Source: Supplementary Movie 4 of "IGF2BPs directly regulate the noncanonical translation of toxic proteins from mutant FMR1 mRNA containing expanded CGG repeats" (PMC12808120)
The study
The authors ask whether IGF2BP proteins affect non-AUG translation of expanded CGG repeats in the FMR1 5'UTR into a polyglycine protein, FMRpolyG. They use human cells and a C. elegans model, 99xCGG, which carries the human FMR1 5'UTR with 99 CGG repeats fused to GFP.

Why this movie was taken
It is one of four movies of worm motion, one per genotype: wild type, 99xCGG, imph-1Δ, and 99xCGG; imph-1Δ. This one is 99xCGG; imph-1Δ: the repeat transgene in animals whose imph-1, the worm IGF2BP orthologue, is disrupted by a stop-in cassette. It appears to show the thrashing assay, though the movie's caption does not say so. In that assay, 3-day-old adults kept at 25 °C are placed singly in M9 buffer, left for 1 min, then watched under a dissecting microscope for 1 min; one thrash is a complete C-shaped body bend. Single panel, one worm, transmitted light; no fluorescent marker is shown. Frame interval, playback speed and scale are not given.

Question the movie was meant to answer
How does a worm of this genotype move, how often does it bend, and does its movement change during the recording?

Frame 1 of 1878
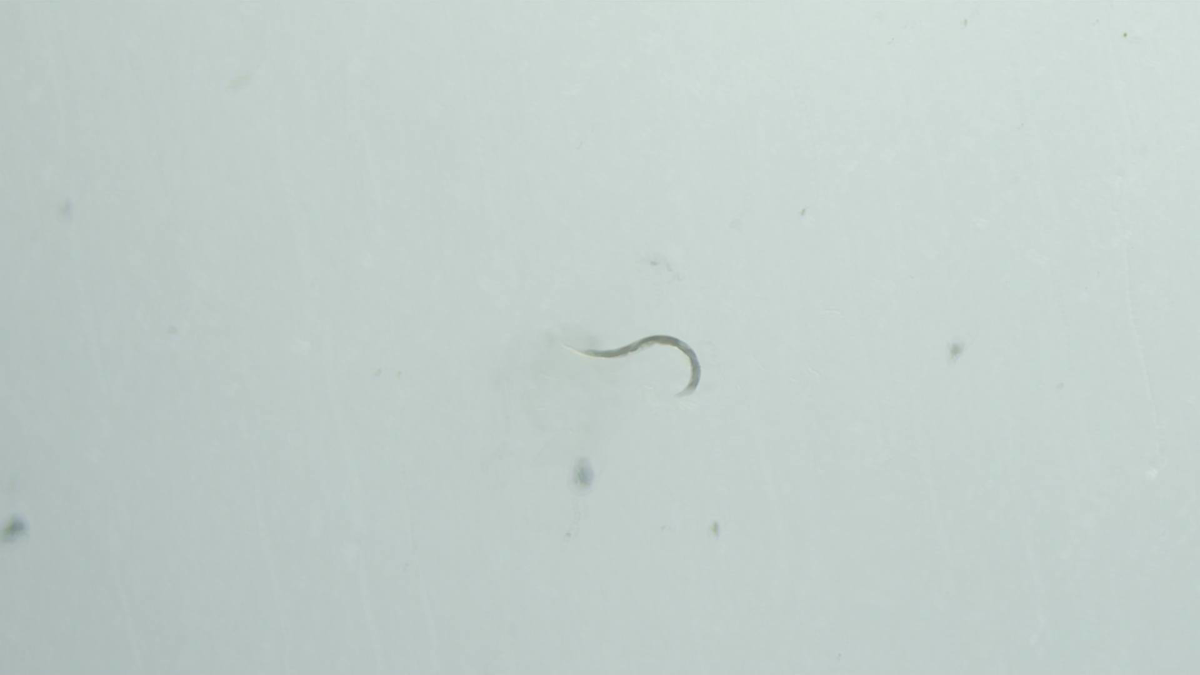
The animal is an adult C. elegans carrying the 99-CGG FMR1 repeat transgene without functional imph-1, and its swimming is a readout of its motor system. In nematodes generally, cholinergic motor neurons contract body-wall muscle on one side while GABAergic neurons relax the opposite side. Proprioceptive feedback helps pass the bend along the body, and the elastic cuticle and internal pressure help restore its shape. In liquid this normally produces rapid, alternating C-shaped bends.

The experiment asks whether losing imph-1 changes the motor effect of the repeat, possibly by altering how much FMRpolyG is made. This transmitted-light view shows only behaviour, not FMRpolyG, and one worm cannot separate a neuronal fault from a muscle one or settle the comparison between genotypes.

Here the body wall holds a deep bend in one half and a shallower opposite bend in the other, so muscle tone differs along the body. The thin clear line beyond one end is a mark on the substrate rather than body, so which end is the head is not yet certain. The dark trunk is mostly gut and gonad. The smooth, unkinked curve fits a worm caught mid-stroke or between bends, but a single posture cannot show whether it is thrashing, or how fast.

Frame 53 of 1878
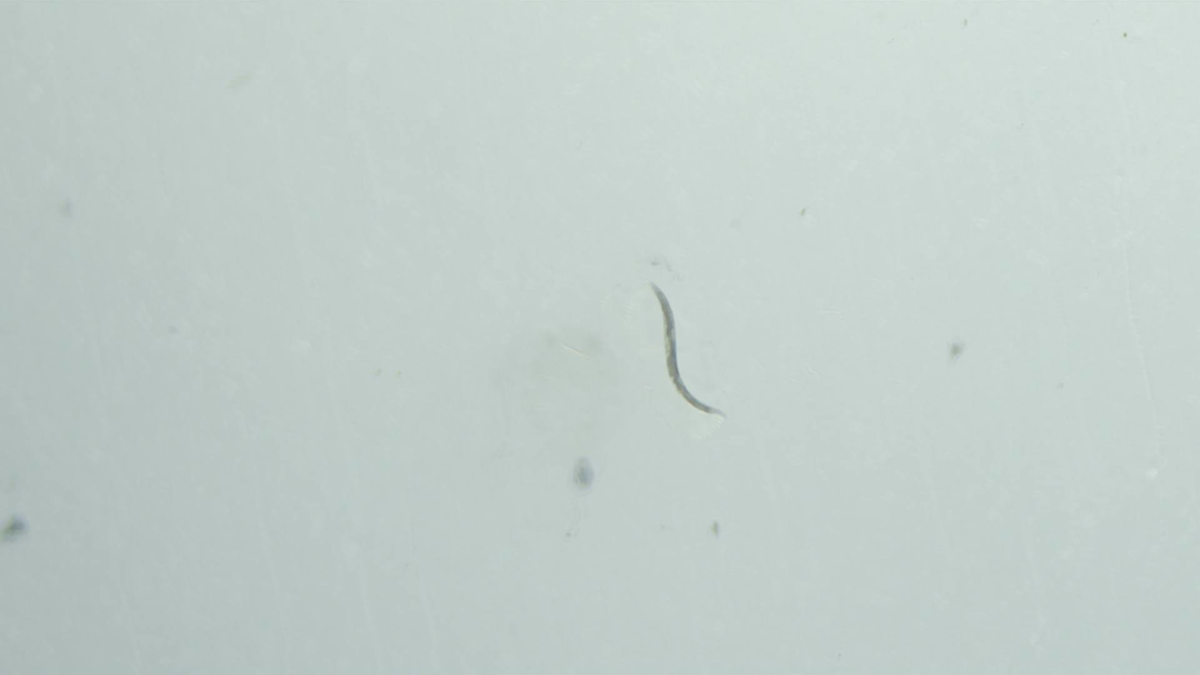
The worm is actively swimming: bends travel along the body and alternate in side, so its motor circuit and body-wall muscle can still produce repeated, reversing contractions. The deep bend of frame 1 became a single C, shifted toward the opposite end, and was followed by a bend to the other side. That sequence then began again, bringing the body to the shallow S seen now. Coordinated contraction and relaxation of opposing muscles probably underlies this passage.

One full cycle takes about 29 frames. If the whole movie is the one-minute assay in real time, that is about one cycle per second.

Each bend starts at the same end, the one that was deeply curved in frame 1. Since bends run from head to tail in forward swimming, that end is probably the head, although the worm has advanced too little so far to rule out a reversal.

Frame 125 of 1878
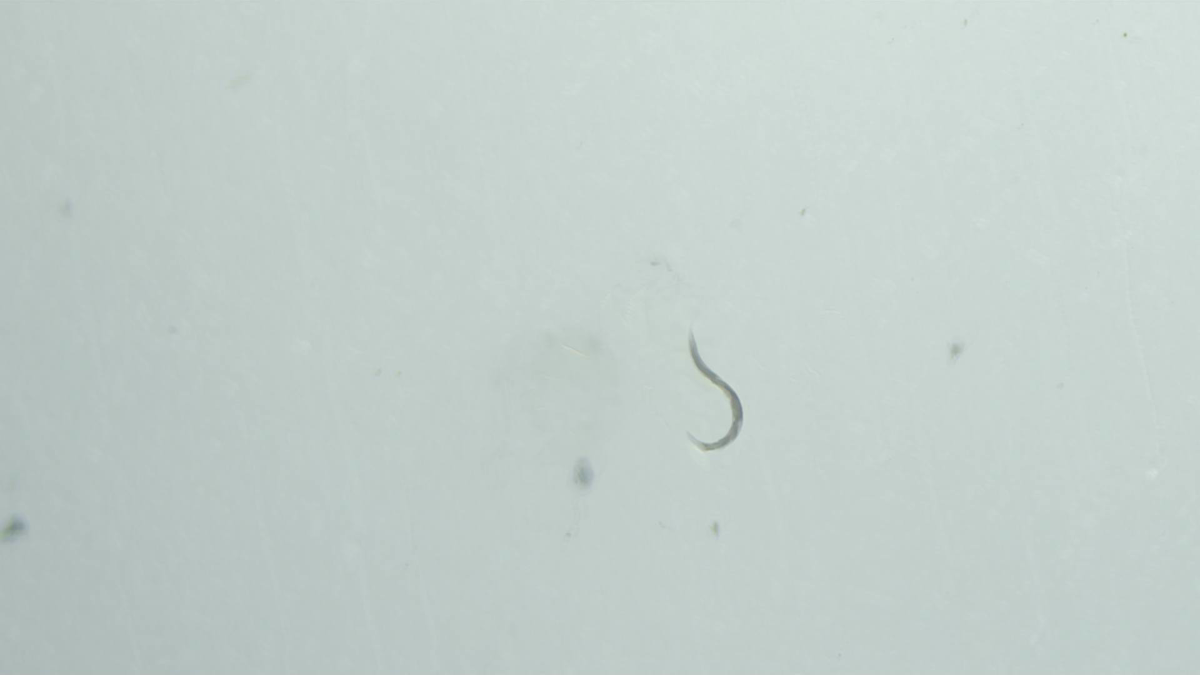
The worm keeps swimming, and its motor circuit keeps launching bends at the same end and passing them along the body. A bend to one side forms near the leading end, then sits in the trailing half a few frames later, by which time the leading end has already curved the other way. The S shapes, including the current one, are this hand-over between bends, while the body forms a near-complete C in between, so contraction is still switching sides in order along the whole length.

About two and a half cycles fit the interval, roughly 28–30 frames each, so the rhythm shows no clear slowing and no pause in the sampled postures. The bend now is among the deepest here, but one deep stroke probably reflects stroke-to-stroke variation.

The worm advances about a quarter of its length toward the end where bends start. Persistence over several cycles favours forward swimming, with that end as the head, since reversals are usually brief.

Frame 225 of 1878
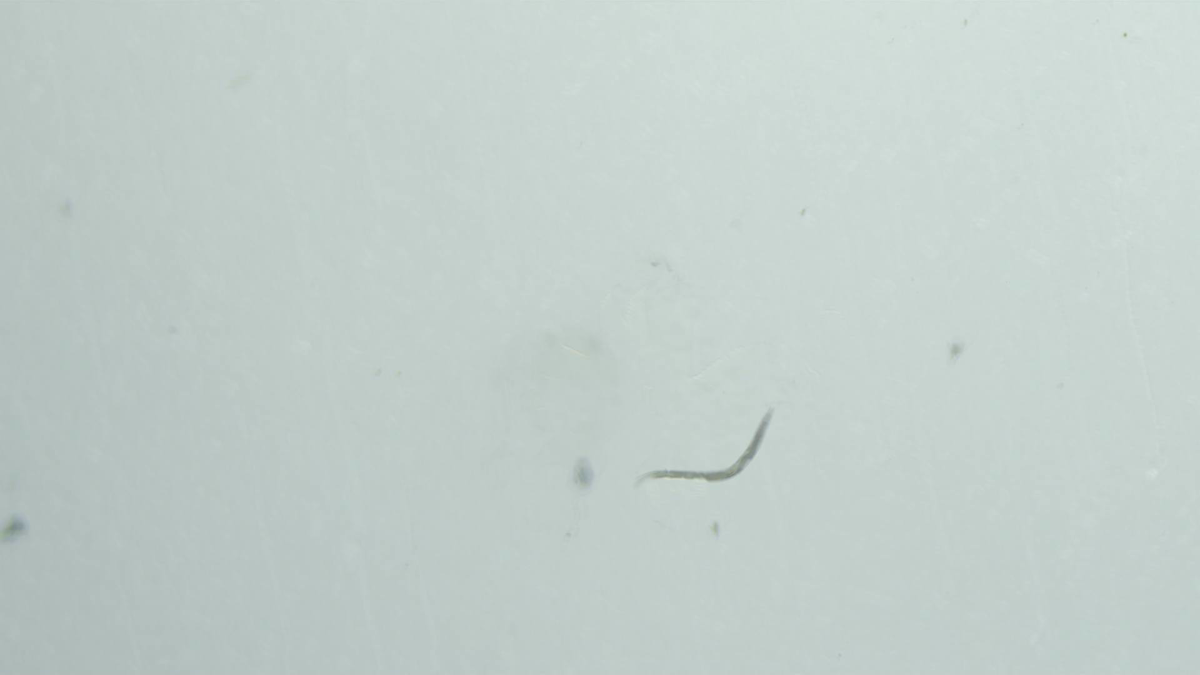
The worm first finishes one slow, deep steering stroke, then returns to quicker, shallower swimming. The bend that was deepening at the previous frame goes on to a nearly closed C on the same side and passes down the body, so this single cycle takes about 43 frames against 28–29 just before. Over it the body axis swings about 45° toward the concave side. Stronger and longer muscle drive on one side therefore probably both steers the worm and delays the next switch, so the deep bend was more than stroke-to-stroke variation.

The three cycles that follow take 26–31 frames and turn the worm only slightly, ending in the current open bend. The shallower bends come with a normal or faster rhythm and undiminished progress, so they look like a return to straighter swimming rather than weaker drive or fatigue.

The worm advances by a little under half its length with the bends still starting at its leading end, which supports forward swimming. No posture persists long enough to be a pause.

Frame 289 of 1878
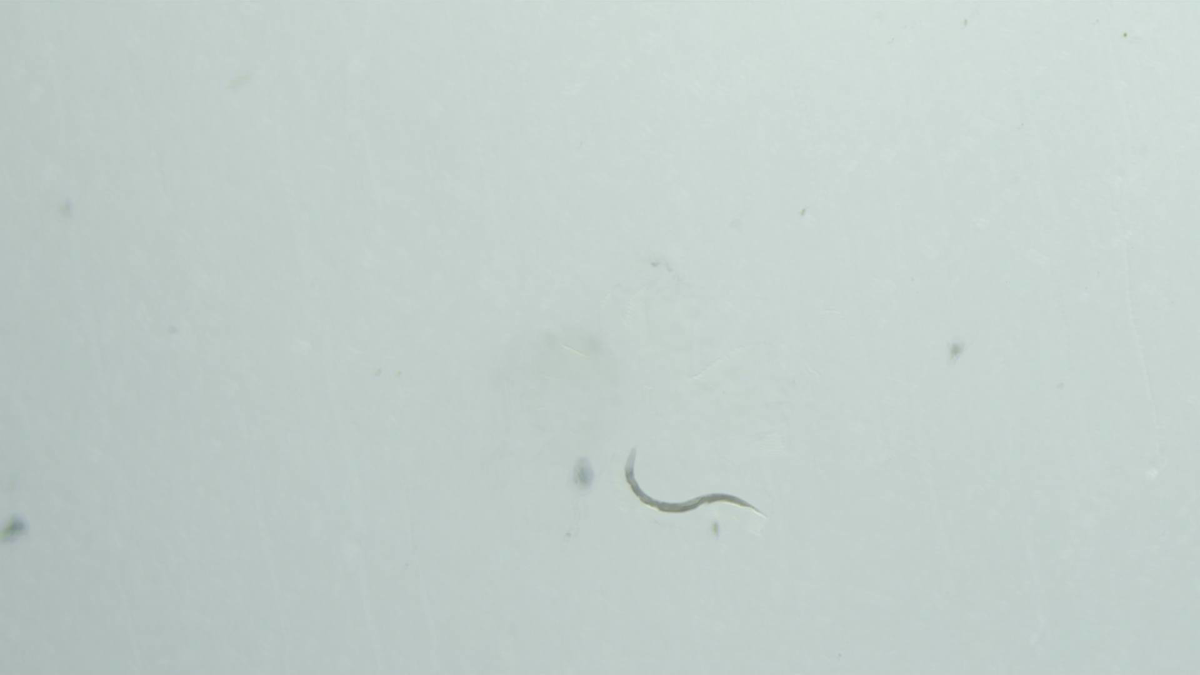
The worm goes on swimming forward and also turns, with one deep stroke probably doing the steering. The motor circuit starts a bend near the leading end, the body-wall muscle deepens it into a strong C, and the bend then passes into the trailing half as the leading end curves the other way. At matched stages before and after that stroke, the body axis has swung roughly 45° toward its concave side, while the worm has advanced only a fraction of its length. This repeats the earlier deep stroke almost exactly and supports asymmetric muscle drive as a way of steering.

This cycle takes about 42 frames, against 26–31 in the shallower strokes before it; perhaps the deep contraction takes longer to build and release. The interruption is a single stroke, so it is not fatigue, and the next reversal is quick.

The trailing end now tapers finely and the leading end looks blunter, favouring the leading end as the head.

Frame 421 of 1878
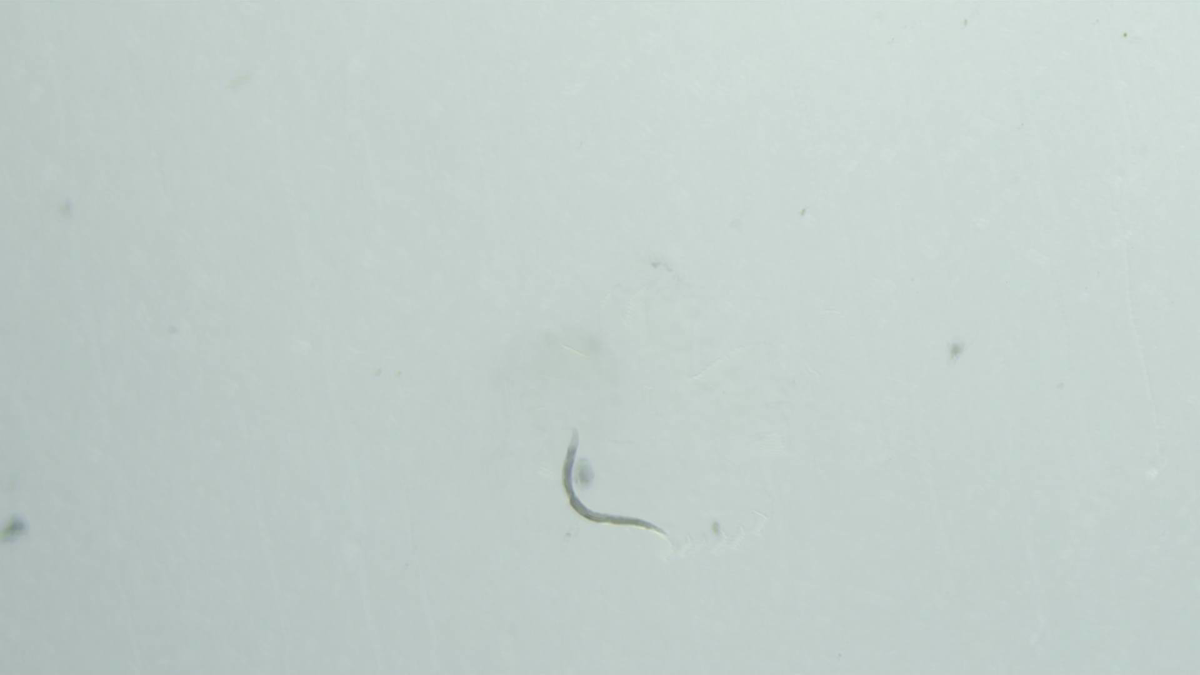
The worm swims on steadily forward, advancing a little over half its length, and its motor circuit settles into a regular, quicker rhythm. Five cycles follow the deep stroke at 24–27 frames each, with no pause. Every bend starts at the paler, blunter leading end and reaches the tail half a few frames later, so contraction spreads head to tail and drives the worm forward; that end is the head.

A bend needs about 12 frames, nearly half a cycle, to cross 60% of the body, which makes the wave about 1.3 body lengths long. In other C. elegans, a wave longer than the body marks swimming in thin fluid, whereas crawling uses a shorter one (PMC4277086), so this worm is using its swimming pattern.

The body axis swings only a few degrees per cycle now, which fits bends that are again shallow and fairly even. A faint zigzag behind the tail may record successive sweeps against a soft surface. If so, contact with that surface could resist the strokes and help propel the worm, and the clear line near the starting position may be an older track.

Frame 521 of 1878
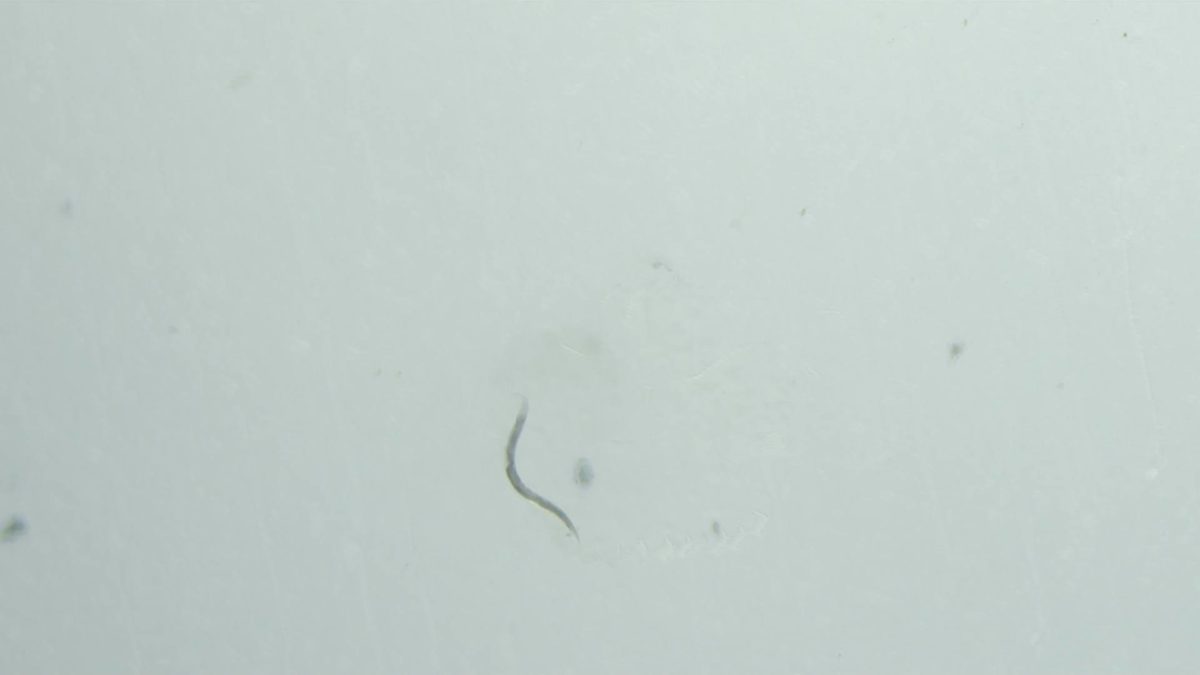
The worm keeps swimming forward, and its motor circuit is running at a notably regular rhythm. Four successive cycles take 24–26 frames each, and each bend again passes from head to tail, alternating sides along the whole length. The worm advances a little under half its length, so contraction is being turned into thrust as effectively as before.

Bends toward one side are slightly deeper than those toward the other, and the body axis swings about 5° per cycle toward that side, with no very deep stroke. A small, repeated left-right bias in muscle drive could therefore steer gradually, though fluid or surface drag might contribute.

The zigzag lengthens only slightly and does not reach the departing tail, so the tail probably touches the surface less now. Neither slowing nor a pause is evident.

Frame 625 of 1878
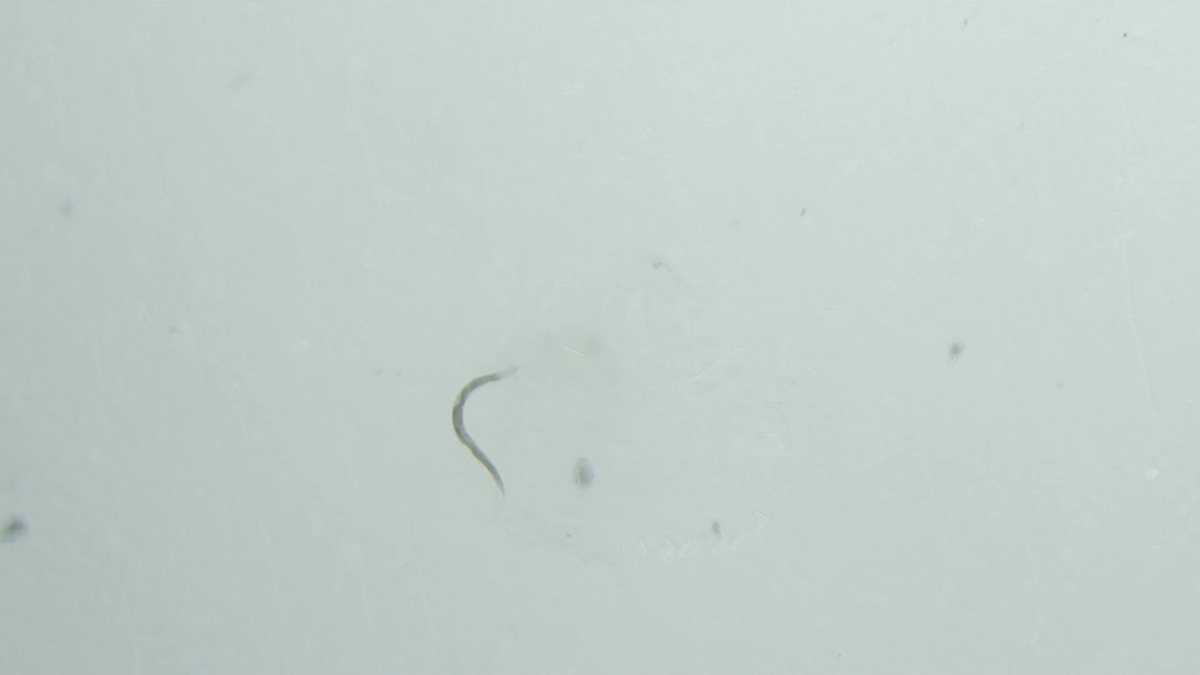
The worm keeps swimming forward at an almost unchanged rhythm while its path curves more tightly. Its motor circuit passes each bend from head to tail and completes a cycle every 24–27 frames. If the movie is one minute in real time, that is close to 70 cycles per minute, with no sign of slowing or a pause.

The body axis swings about 4° per cycle at first, then about 10° in the last complete cycle, always toward the same side, which strengthens the case for a small, sustained bias in muscle drive. The latest C is deeper and lies closer to the head, which now curves toward that side, so stronger anterior contraction is probably sharpening the turn. The worm still advances by a little under half its length, as in the previous interval, so the steering costs little forward progress.

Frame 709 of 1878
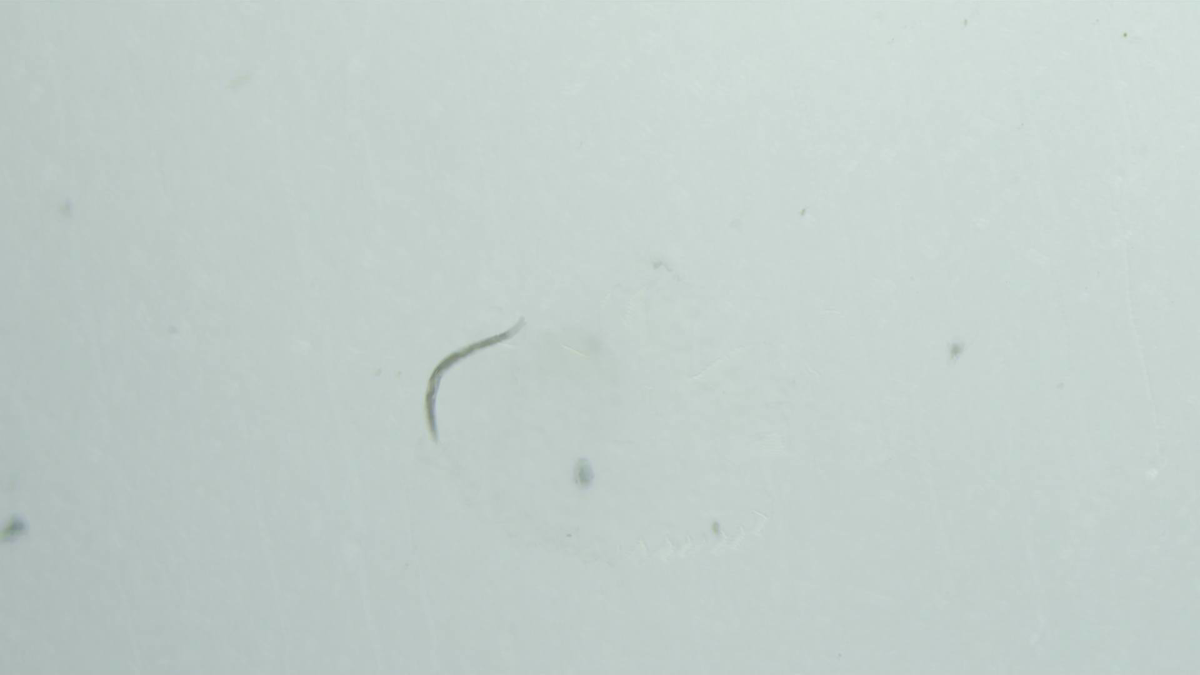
The worm keeps swimming forward with a steady motor rhythm while it holds the tighter turn. Contraction alternates sides about every 13–15 frames and each bend travels from the head half into the tail half, so a full cycle takes 26–30 frames. That is a little longer than the 24–27 of the straighter stretch before. Neither a progressive slowing nor a pause is evident.

The path curves on: the body axis swings roughly 30° over three cycles, while the worm advances about a third of its length. Bends toward the turn are deeper in every cycle than those away from it, which supports a sustained left-right bias in muscle drive. The turn stays near 10° per cycle, so the sharper steering that began just before the previous frame is kept up by repeated moderate strokes rather than by one large contraction. A slight opposite curve at the head now begins the next stroke.

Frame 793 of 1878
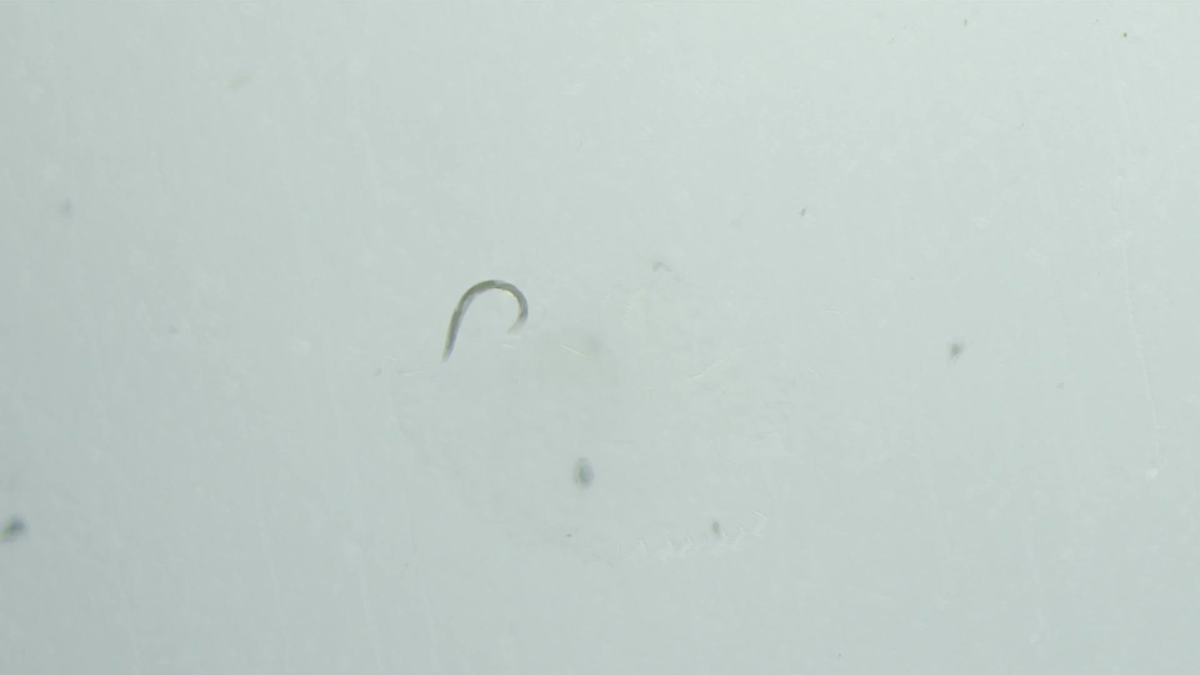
The worm keeps swimming forward while turning, then curls its anterior body into a hook. Contraction still alternates sides in regular head-to-tail waves: three cycles run at 27–30 frames each, and every one swings the body axis by about 10° toward the same side. Progress is not lost to this steering, since the worm still advances about two-fifths of its length.

Bends toward the inside of the turn stay deeper than those away from it, so the bias in muscle drive is mainly one of depth.

The current hook is toward the inside of the turn. It starts at the head like the strokes before it, but the anterior muscle goes on contracting where those had begun to release, so the bend is deeper and stays near the head. Strong or prolonged anterior contraction probably produces it, and it resembles the start of the deep stroke near frame 289. Whether it sharpens the turn is not yet visible.

